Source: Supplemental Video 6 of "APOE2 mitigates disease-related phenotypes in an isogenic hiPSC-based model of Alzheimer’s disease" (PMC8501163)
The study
The authors use gene editing to make isogenic APOE3 and APOE2 human iPSC lines carrying familial Alzheimer's mutations, differentiate them into mixed neural cultures, and sort these with magnetic beads against CD44 into an astrocyte (CD44-positive) and a neuron (CD44-negative) population to compare disease-related phenotypes.

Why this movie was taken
It is part of the functional check of the sorted populations. Cells are from the PSEN1 A246E line edited to APOE2/2. They are loaded with Fluo-4-AM (green, brighter when calcium rises); no stimulus is described. Single field, two clips in succession, labelled in the frames: first "PSEN1 A246E E2/2 ASTROCYTE", later "PSEN1 A246E E2/2 NEURON". Widefield fluorescence, 20x objective, one frame per second for 300 s per population; the printed clock is min:s and appears to restart for the second clip. White arrows may be overlaid; the paper does not explain them. No scale bar.

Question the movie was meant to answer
What does spontaneous calcium activity look like over time in each sorted population, and do the two differ?

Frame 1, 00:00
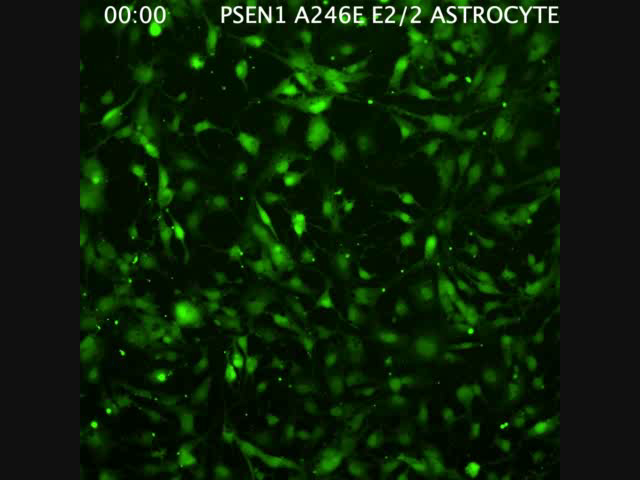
The cells here are human iPSC-derived astrocytes, the CD44-positive fraction, carrying a familial Alzheimer's mutation in presenilin-1, the catalytic subunit of γ-secretase, with both APOE alleles edited to E2. Astrocytes do not fire action potential trains. In other preparations their spontaneous calcium rises come largely from the ER, where IP3 receptors open and SERCA pumps then refill the store, so events usually last seconds to tens of seconds. They can spread between neighbours through gap junctions or released ATP. Neurons instead admit calcium mainly through voltage-gated channels and glutamate receptors when they fire. The recording asks whether the sorted populations show these different rhythms; one frame per second suits slow glial events but would blur single spikes.

At the start, the astrocytes form a dense but uneven layer of spindle-shaped, polygonal and broader flat cells, some extending thin processes toward neighbours, which could support cell-to-cell signalling. Nearly all hold enough Fluo-4 to be visible, so most have intact membranes and active esterases. A few compact cells are much brighter, but in one frame this could mean high calcium, thicker cell bodies or heavier dye loading; the smallest, roundest ones may be dying. Activity cannot yet be judged: this is the baseline for each cell.

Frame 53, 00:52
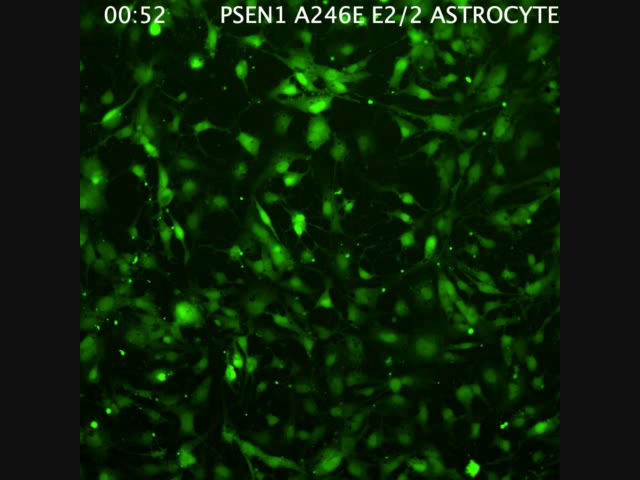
A few astrocytes already signal during this first minute, while most of the layer stays at its resting calcium. One bright elongated cell rises about a quarter above baseline from 00:08, peaks at 00:14 and recovers by 00:24. A small thin cell more than doubles its Fluo-4 signal within about four seconds at 00:28 to 00:30 and is back near rest by 00:40. Another small round cell rises twice, peaking around 00:08 and again around 00:44, and a spindle-shaped cell near the field's edge climbs more slowly to peaks at 00:14 and 00:42, still partly raised at 00:52.

These cells are scattered, rise at different moments and do not recruit their neighbours, so each probably releases its own ER calcium through IP3 receptors before SERCA and plasma-membrane pumps clear it. Calcium entry could give the same time courses.

Most compact bright cells hold almost the same intensity, so thickness or heavier dye loading explains them better than a transient, although sustained high calcium remains possible. Unstimulated astrocytes in this layer can therefore signal, but only in a small minority at any moment.

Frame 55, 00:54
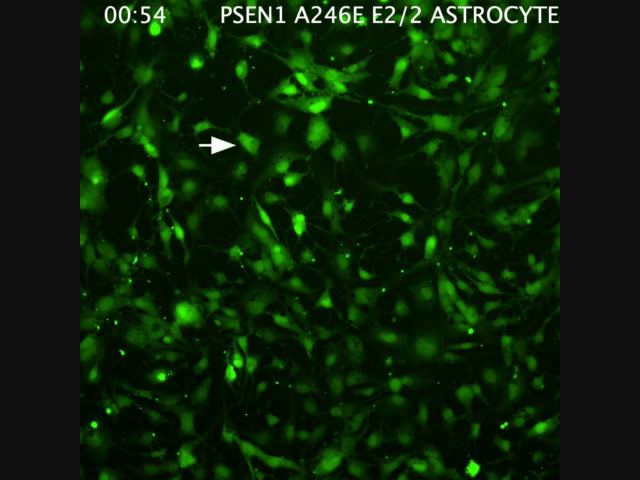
Over these two seconds no astrocyte starts a new rise and no signal passes between neighbours; the cells that fired in the first minute are at rest or still clearing calcium. The arrow that has just been added points to a single polygonal astrocyte lying somewhat apart from the crowded clusters. Its Fluo-4 signal is flat, so it is still at rest. The authors have probably marked it because it is about to signal.

If this cell does fire, its relative isolation would make its source easier to judge. A rise confined to it would fit its own IP3 receptors releasing ER calcium, whereas a rise following one in a neighbour would suggest gap-junction or ATP coupling. Two seconds is short for astrocytes, whose events here take several seconds to rise and longer to clear, so this pause adds little to the picture of scattered single-cell activity.

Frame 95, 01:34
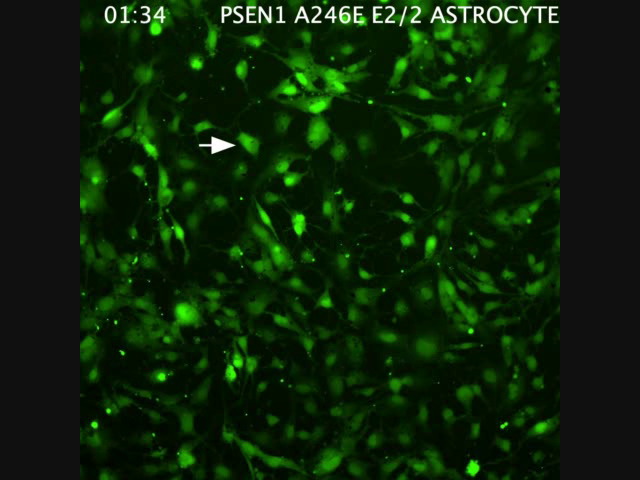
The arrowed astrocyte produces a slow calcium transient and then returns toward rest. Its Fluo-4 signal is flat at 01:00, rises from about 01:06, peaks near 01:16 about 40 per cent above baseline, and is nearly back by 01:34. At half its height the event lasts about 16 seconds, far longer than the calcium signal of a single action potential.

Its immediate neighbours hold steady before and after, so no wave triggered this event or spread from it. That favours a source within the cell, probably IP3 receptors releasing ER calcium, with SERCA and plasma-membrane pumps then clearing it. Calcium entry could look the same without a blocker.

It is not the only active cell. A thin spindle-shaped astrocyte elsewhere, unarrowed, doubles its signal between 01:18 and 01:22 and has mostly cleared it by 01:34, a faster rise than in the arrowed cell. The small round cell that fired twice in the first minute also begins to rise again from 01:24. The layer's activity is thus sparse and unsynchronised, with rise times that differ from cell to cell, and one or two events say nothing about the PSEN1 mutation or APOE2.

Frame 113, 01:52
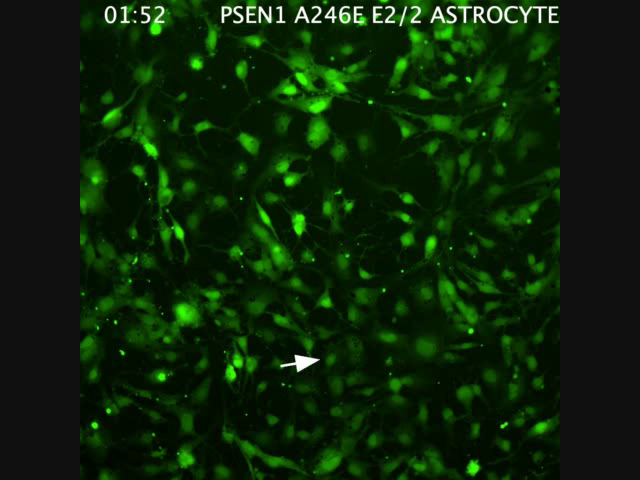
Activity moves to other astrocytes. An unarrowed cell in a crowded part of the layer starts to rise about 01:40, is roughly half again as bright by 01:46, and is already falling at 01:52. The small round cell that signalled earlier peaks again around 01:36 to 01:40, so at least one astrocyte in this layer fires repeatedly. A bright elongated cell elsewhere climbs more slowly through the whole interval, a sign of continued release, store-operated entry or slow clearance rather than a brief event.

The first arrowed cell stays near rest, with no second rise and no late response in its neighbours, which supports an event confined to one cell. IP3 receptor inactivation or store refilling could delay its next release, but a lack of new IP3 would look the same.

A new arrow marks a different astrocyte, a small, dim cell with close neighbours, which shows no transient by 01:52. Its weak Fluo-4 signal may reflect a thin cell body, low dye loading or low resting calcium. Because the first arrow appeared before its cell fired, this one may also anticipate an event, and its neighbours would make a better test of spread.

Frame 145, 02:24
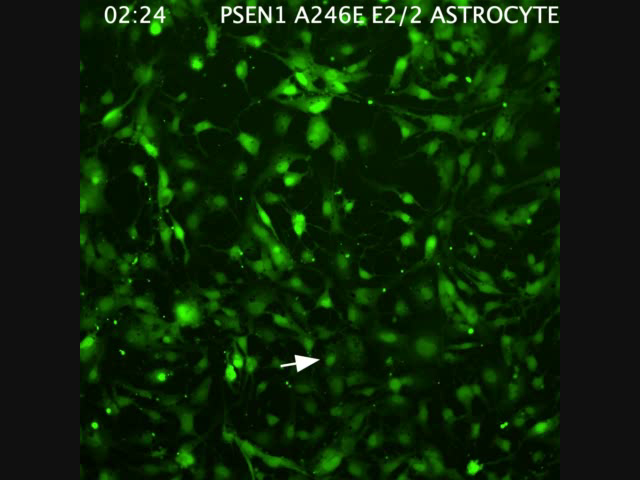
Two astrocytes produce large calcium transients that start within the same two seconds. The arrowed cell rests until 01:58, rises from 02:00 to a peak around 02:06, more than twice its baseline, and fades close to baseline by 02:24. A second, unarrowed cell at the field's edge also rises from 02:00, more steeply: it reaches the top of the display's range by 02:04, stays there until about 02:16 and is still clearly raised at 02:24, so its calcium is cleared more slowly and its true peak is hidden.

The cells are far apart. The small round cell that fired before lies roughly between them and gives another, weaker rise from about 01:58, but the other cells between them stay steady. Chance overlap is therefore simpler than a wave through the layer, though a shared diffusible trigger cannot be excluded. The arrowed cell's close neighbours do not follow, so coupling there was probably too weak to recruit them visibly.

Both large events fit regenerative IP3-driven ER release followed by pumping, with differences in release, clearance or dye loading affecting their duration. The arrows evidently do not mark every active cell.

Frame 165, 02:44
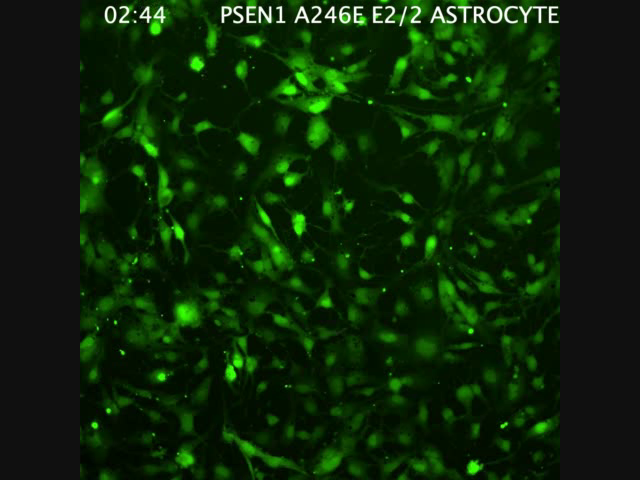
The astrocyte at the field's edge finishes clearing its calcium while other cells begin new rises. Its Fluo-4 signal, well above rest at 02:24, falls by half of that within about ten seconds and then trails off, close to its resting level by 02:44. Counting from 02:00, the event lasts roughly 45 seconds, longer than the first two arrowed transients. The long tail suggests continued IP3-driven release, store-operated entry or slower pumping; calcium binding to Fluo-4 itself can also prolong the decay in a heavily loaded cell.

The second arrowed cell stays near rest after its arrow disappears, and no neighbour of either cell responds late, which further weakens the case for a spreading wave. From about 02:34, however, a branched, spindle-shaped astrocyte in another part of the layer begins a slow climb, and a compact bright cell rises by 02:44. A dim cell cut by the field's edge brightens sharply at 02:44. These cells are well separated and rise at different speeds, so the layer is not returning to silence but passing activity irregularly among unrelated cells.

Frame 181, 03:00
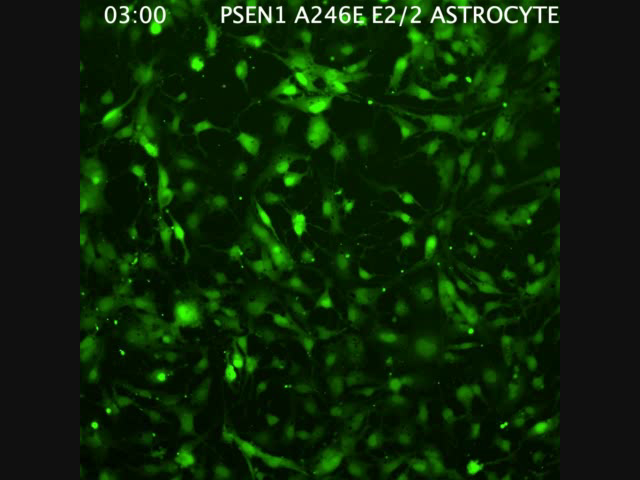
A third arrowed astrocyte, a thin, weakly stained cell among close neighbours, produces a small calcium transient. Its Fluo-4 signal starts to rise about 02:42, peaks around 02:48 to 02:50 at roughly one and a half times its baseline, falls by half in about 10 seconds, and is still slightly raised at 03:00. SERCA and plasma-membrane pumps are probably clearing calcium released through IP3 receptors, although entry across the membrane remains possible.

Other astrocytes are active at the same time. The branched spindle-shaped cell reaches a plateau about a third above its baseline from 02:48 and holds it to the end of the interval, the slowest event so far, while the compact bright cell peaks near 02:48 and only partly recovers. Such prolonged rises suggest continued release or store-operated entry rather than a single discharge of the ER.

The cells adjoining the arrowed one stay steady, so again contact does not visibly recruit neighbours, and the two previously arrowed cells do not fire again. Overlapping rises in distant cells with different time courses fit independent release better than a coupled network.

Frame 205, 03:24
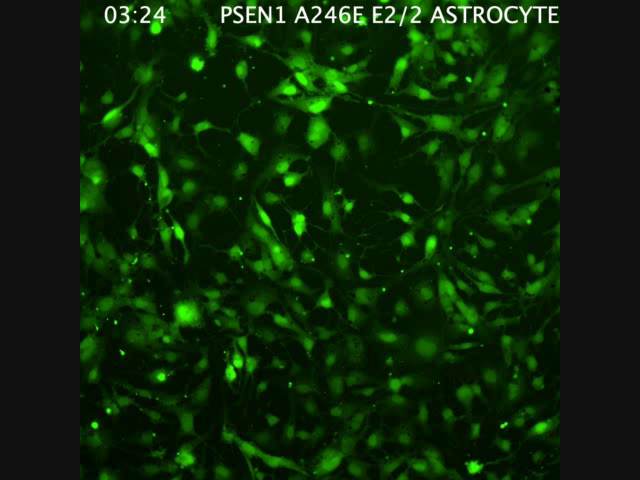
The astrocytes start no large transient for most of this interval, and only at its end do several cells begin to rise. The branched spindle-shaped cell, raised since before 03:00, falls steadily from about 03:10 and is close to its earlier level by 03:24, so its event lasts nearly a minute in all. That length points to sustained release or store-operated entry, with pumps slowly gaining the upper hand.

Between 03:20 and 03:24 the dim cell cut by the field's edge brightens a second time, and the thin spindle-shaped cell that fired at 01:22 starts to rise again. Both had been near rest for tens of seconds, enough for IP3 receptors to recover and stores to refill, so repeated release by the same cells is plausible.

The third arrowed cell recovers without firing again, and its close neighbours show no delayed response, so its transient seems to have stayed within one cell. The quiet across most of the layer fits IP3 usually remaining below the level needed for a cell-wide release. Small events confined to fine processes could still be missed.

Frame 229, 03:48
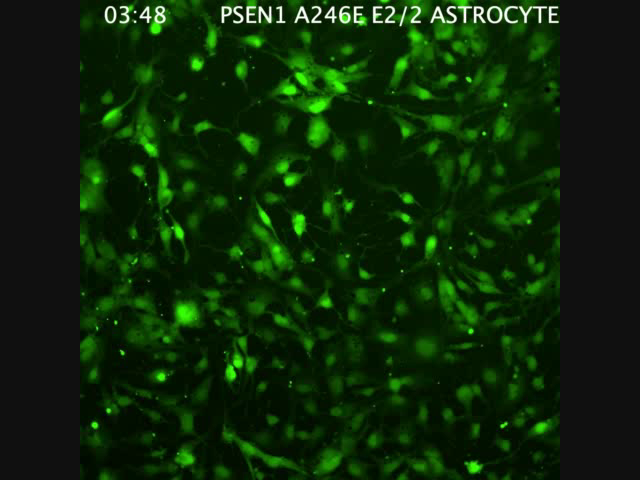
The thin spindle-shaped astrocyte that first fired at 01:22 fires again. Its Fluo-4 signal rises by about three quarters between 03:24 and 03:28, stays high until about 03:38, and is back at rest by 03:48. This second event is smaller but roughly twice as long as the first, so the same cell can release for different lengths of time, perhaps through differing IP3 levels or ER filling. A cell at the field's edge, far from it, also rises slowly from about 03:22, peaks near 03:33 about 60 per cent above baseline, and has mostly recovered by 03:48.

The two are too far apart, and the cells between them too steady, for a visible wave. The arrowed cells do not fire again here, so repeated release is a property of some cells only.

The whole field has also brightened gradually since the start, by about a quarter, and the gaps between cells most in proportion. That fits dye released into the medium or another diffuse background better than a shared calcium rise. Fluo-4 intensity is not calibrated and cannot reveal whether resting calcium or ER filling is altered by the PSEN1 mutation.

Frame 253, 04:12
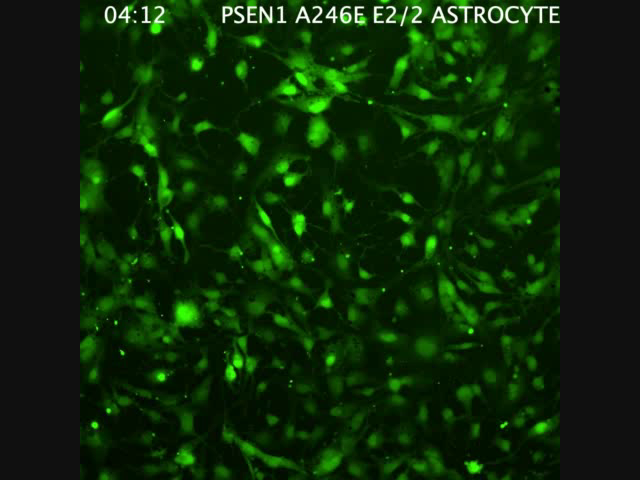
The second arrowed astrocyte, which fired at 02:00, begins a second calcium rise two minutes later. The small cell below the centre of the layer is at its resting level through 03:58, creeps up from about 04:00, is a fifth brighter by 04:06, and has doubled its signal by 04:12. Its rise is slower than in its first event, which climbed within about six seconds.

A slow foot followed by a steep climb fits regenerative ER release: calcium from the first open IP3 receptors helps open others once a threshold is reached. A slower IP3 build-up or a less sensitive store could explain the longer foot. Calcium entry, or a residual neuron in the sorted fraction, remains possible.

Adjoining cells stay steady and none brightens beforehand, so the rise probably began within this cell. The rest of the layer is nearly quiet, the transients of the preceding half minute having cleared. The repeat shows that this cell is not refractory for long, and that a few excitable cells contribute a disproportionate share of the layer's activity.

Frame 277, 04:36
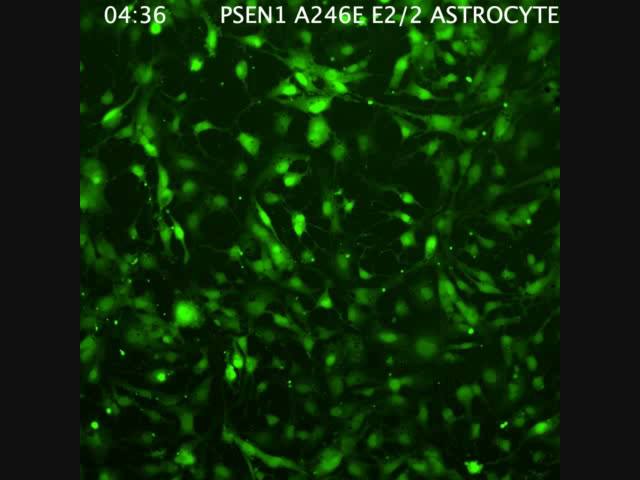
The twice-firing astrocyte reaches its peak and starts to recover. Its Fluo-4 signal levels off from about 04:14 to 04:26 at more than twice its baseline, then falls, and at 04:36 nearly half of the rise remains. In its first event the signal peaked for only a few seconds, so calcium delivery outlasts the first release here. Sustained opening of IP3 receptors or store-operated entry balancing SERCA and plasma-membrane pumps would hold such a plateau, although saturation of Fluo-4 could flatten a true peak.

The long plateau and slow recovery argue against a single action potential in a residual neuron, but prolonged firing cannot be excluded without a blocker.

Adjoining cells do not visibly brighten during or after the event, which weakens the possibility of delayed spread. The rest of the layer shows no comparable transient. The two events have nearly the same amplitude, so the cell's store had probably refilled in the two minutes between them, unless dye saturation hid a difference.

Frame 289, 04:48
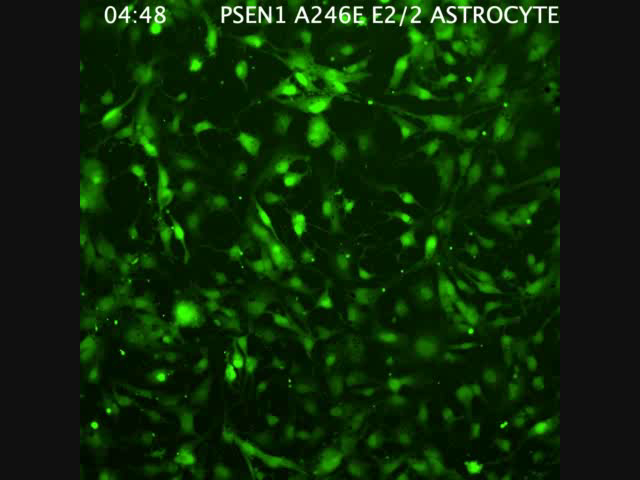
The twice-firing astrocyte continues to clear its calcium, while no comparable transient appears elsewhere. Its Fluo-4 signal falls from about twice its rise's midpoint at 04:26 to near the midpoint at 04:36, and by 04:48 about a quarter of the rise remains. The event has thus lasted more than 40 seconds, and its decay is slower than after the first event, when the signal had nearly settled within 25 seconds of onset.

The slower recovery suggests prolonged release, store-operated entry or tired pumps; Fluo-4 buffering alone would have slowed both events alike. The gradual brightening of the surrounding background also makes the last part of the decay look less complete than it is. The long tail makes a brief neuronal spike an unlikely source.

Adjoining cells stay level throughout the decay, so no delayed spread is seen. Near the end of this clip the astrocyte pattern is one of slow, single-cell transients in roughly a dozen cells, a few of which repeat, with no visible wave.

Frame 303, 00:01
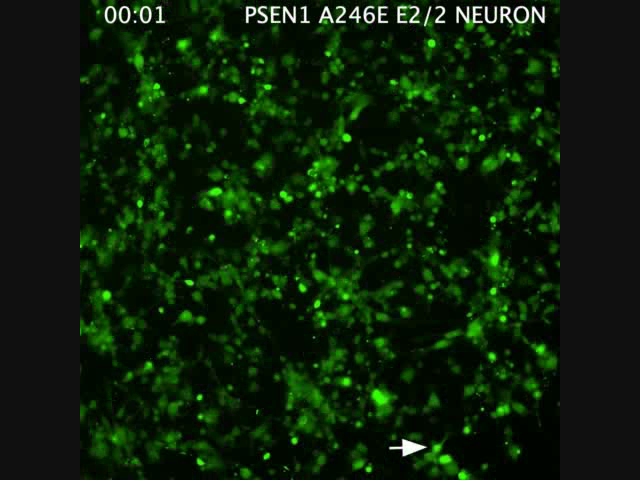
The astrocytes end their clip with little new activity: a cell cluster at the field's edge brightens slowly over these last seconds without peaking, and the twice-firing cell stays slightly above rest. Over five minutes at least a dozen astrocytes have shown slow transients, each without visible recruitment of neighbours, and at least three have fired more than once. The cells are now the CD44-negative, neuron-enriched fraction of the same line, in a separate culture. Their cell bodies are mostly much smaller and rounder than the astrocytes', and many gather in clumps, as iPSC-derived neurons often do. Few neurites are visible, probably because such thin processes hold little Fluo-4 and blur in widefield, so connectivity cannot be judged. Some elongated cells could be progenitors or residual glia, since lacking CD44 does not prove neuronal identity.

One moment cannot separate firing from heavy dye loading, cell thickness or stress, and some of the small, bright, round bodies may be dying. An arrow already marks a small cell with a short process, touching a brighter cluster near the field's edge. If these neurons fire, voltage-gated calcium entry should give steep rises, within a frame or two, and synaptic coupling might make several cells rise together.

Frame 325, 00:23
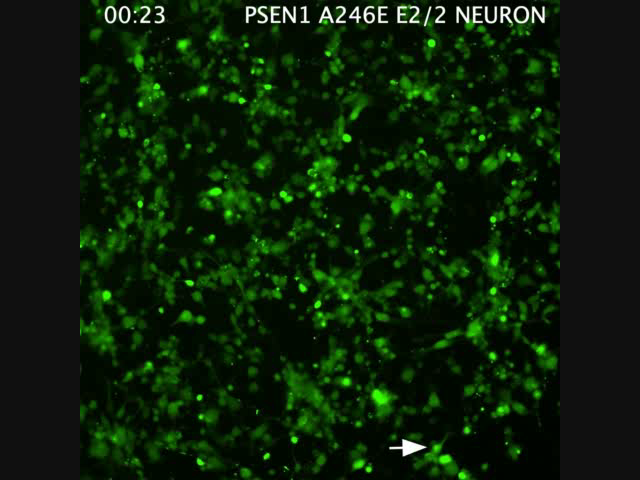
The arrowed neuron is repeatedly active. Its Fluo-4 signal is high at 00:01, falls, peaks again at 00:09, drops by about a third by 00:17, and is high once more at 00:23. Rises completed within two to six seconds and recurring every 10 to 15 seconds fit bursts of spikes opening voltage-gated calcium channels, each followed by pumping and Na⁺/Ca²⁺ exchange. ER release can add to such bursts: in other human neurons carrying PSEN1 A246E, calcium bursts needed both external calcium and ryanodine receptors [PMC11341060].

Other cells change much more slowly. A cell at the far edge of the layer brightens by about a quarter over these 22 seconds, a dim cell beside a bright round one nearly doubles, and one clump rises slightly. Such slow rises resemble astrocyte events more than spike bursts, so they could come from residual glia, progenitors or immature neurons.

The bright cells touching the arrowed neuron stay level and the slow rises are scattered, so no synchronous network burst is seen. Synaptic coupling may still be immature, or firing too sparse to recruit neighbours.

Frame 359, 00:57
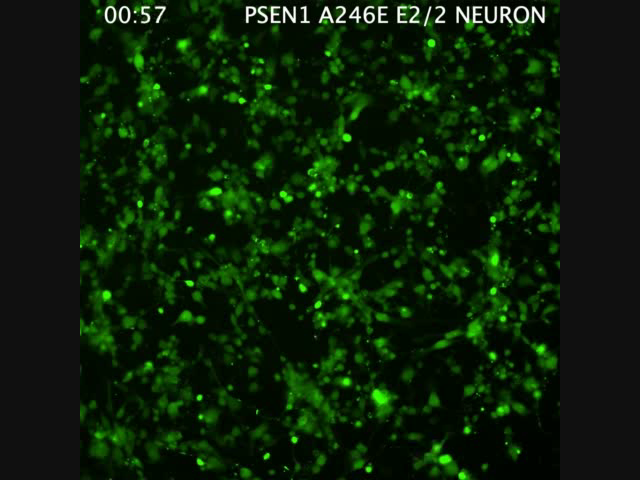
The arrowed neuron fires again and then rests before a new rise. Its Fluo-4 signal is high at 00:23 to 00:25 and peaks again near 00:31, then stays low from about 00:39 to 00:53, and climbs steeply between 00:55 and 00:57. Clustered events separated by a pause of some 20 seconds fit irregular bursts of spikes opening voltage-gated calcium channels, followed by pumping and Na⁺/Ca²⁺ exchange.

The strongest change is elsewhere. An elongated, initially dim cell more than triples its Fluo-4 signal between about 00:41 and 00:47 and is still bright at 00:57. This rise takes about 10 seconds and outlasts any single spike, so it fits sustained firing, prolonged ER release or a residual glial cell. Meanwhile the slow cell at the edge of the layer loses much of the calcium it had gained by 00:25.

The bright cells beside the arrowed neuron and the large clumps stay level, so activity remains local and no network burst is visible. Long, thin processes can now be made out between some clusters, probably because compression has settled rather than because they grew; their presence does not show working synapses.

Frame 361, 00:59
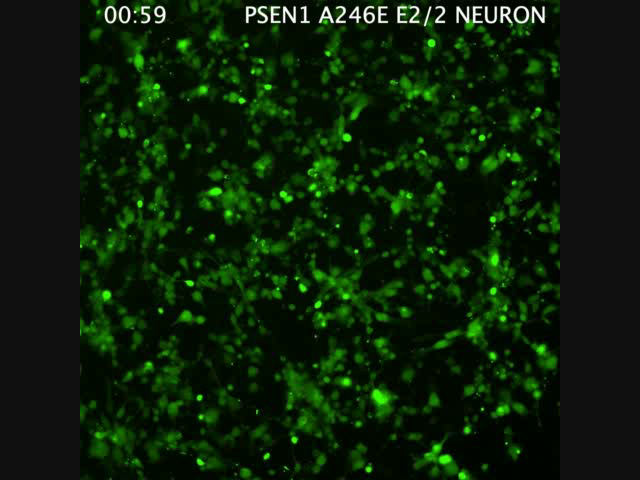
The previously arrowed neuron completes a steep calcium rise. Its Fluo-4 signal, low until 00:55, has climbed by about half at 00:59, most of it within the last four seconds. This confirms a new cycle and strengthens the case for repeated bursts of spikes opening many voltage-gated calcium channels at once; a slow, pump-limited drift could not rise so fast. The arrow has already gone, so the authors' marks do not cover all of this cell's activity.

The bright cells touching it do not rise with it, and neither the clumps nor the cells linked by processes brighten together, so the burst is not visibly passed on. The elongated cell that brightened before 00:50 is still raised, which separates its sustained calcium from this neuron's brief events.

Thin processes soften across the whole field at once while most cell bodies keep their brightness. This fits a compression refresh rather than neurites retracting.

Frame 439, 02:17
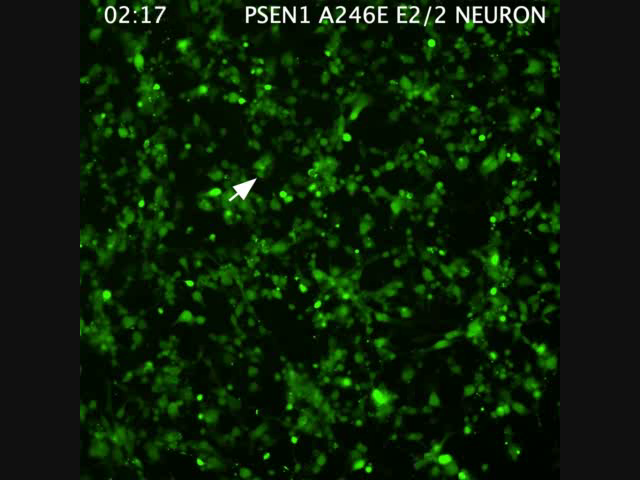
The neuron-enriched cells show several clear transients during these 78 seconds. The cell at the tip of the new arrow, the lowest of a small blurred group, raises its Fluo-4 signal by about half around 01:24, recovers by 01:35, and rises again more weakly near 01:56 and 02:12. The neuron arrowed at the start of the clip keeps firing, with steep peaks at 01:15, 01:51 and 02:15. Both recur within tens of seconds, as bursts of spikes with calcium entry through voltage-gated channels would.

Other cells are active without arrows. One near the field's edge nearly doubles at 01:19 and rises again around 01:55, and an elongated cell brightens at about 01:27 to 01:41. The slow cell that had brightened early in the clip rises again to almost three times its resting level by 02:11, over some 20 seconds. Such a slow event fits prolonged ER release, sustained firing or a residual glial cell better than a single burst.

The peaks fall at different times in different cells, and adjoining cell bodies mostly stay level. The layer is therefore active but not visibly synchronised, which suggests weak or immature synaptic coupling, though silent synapses and missed single spikes cannot be excluded.

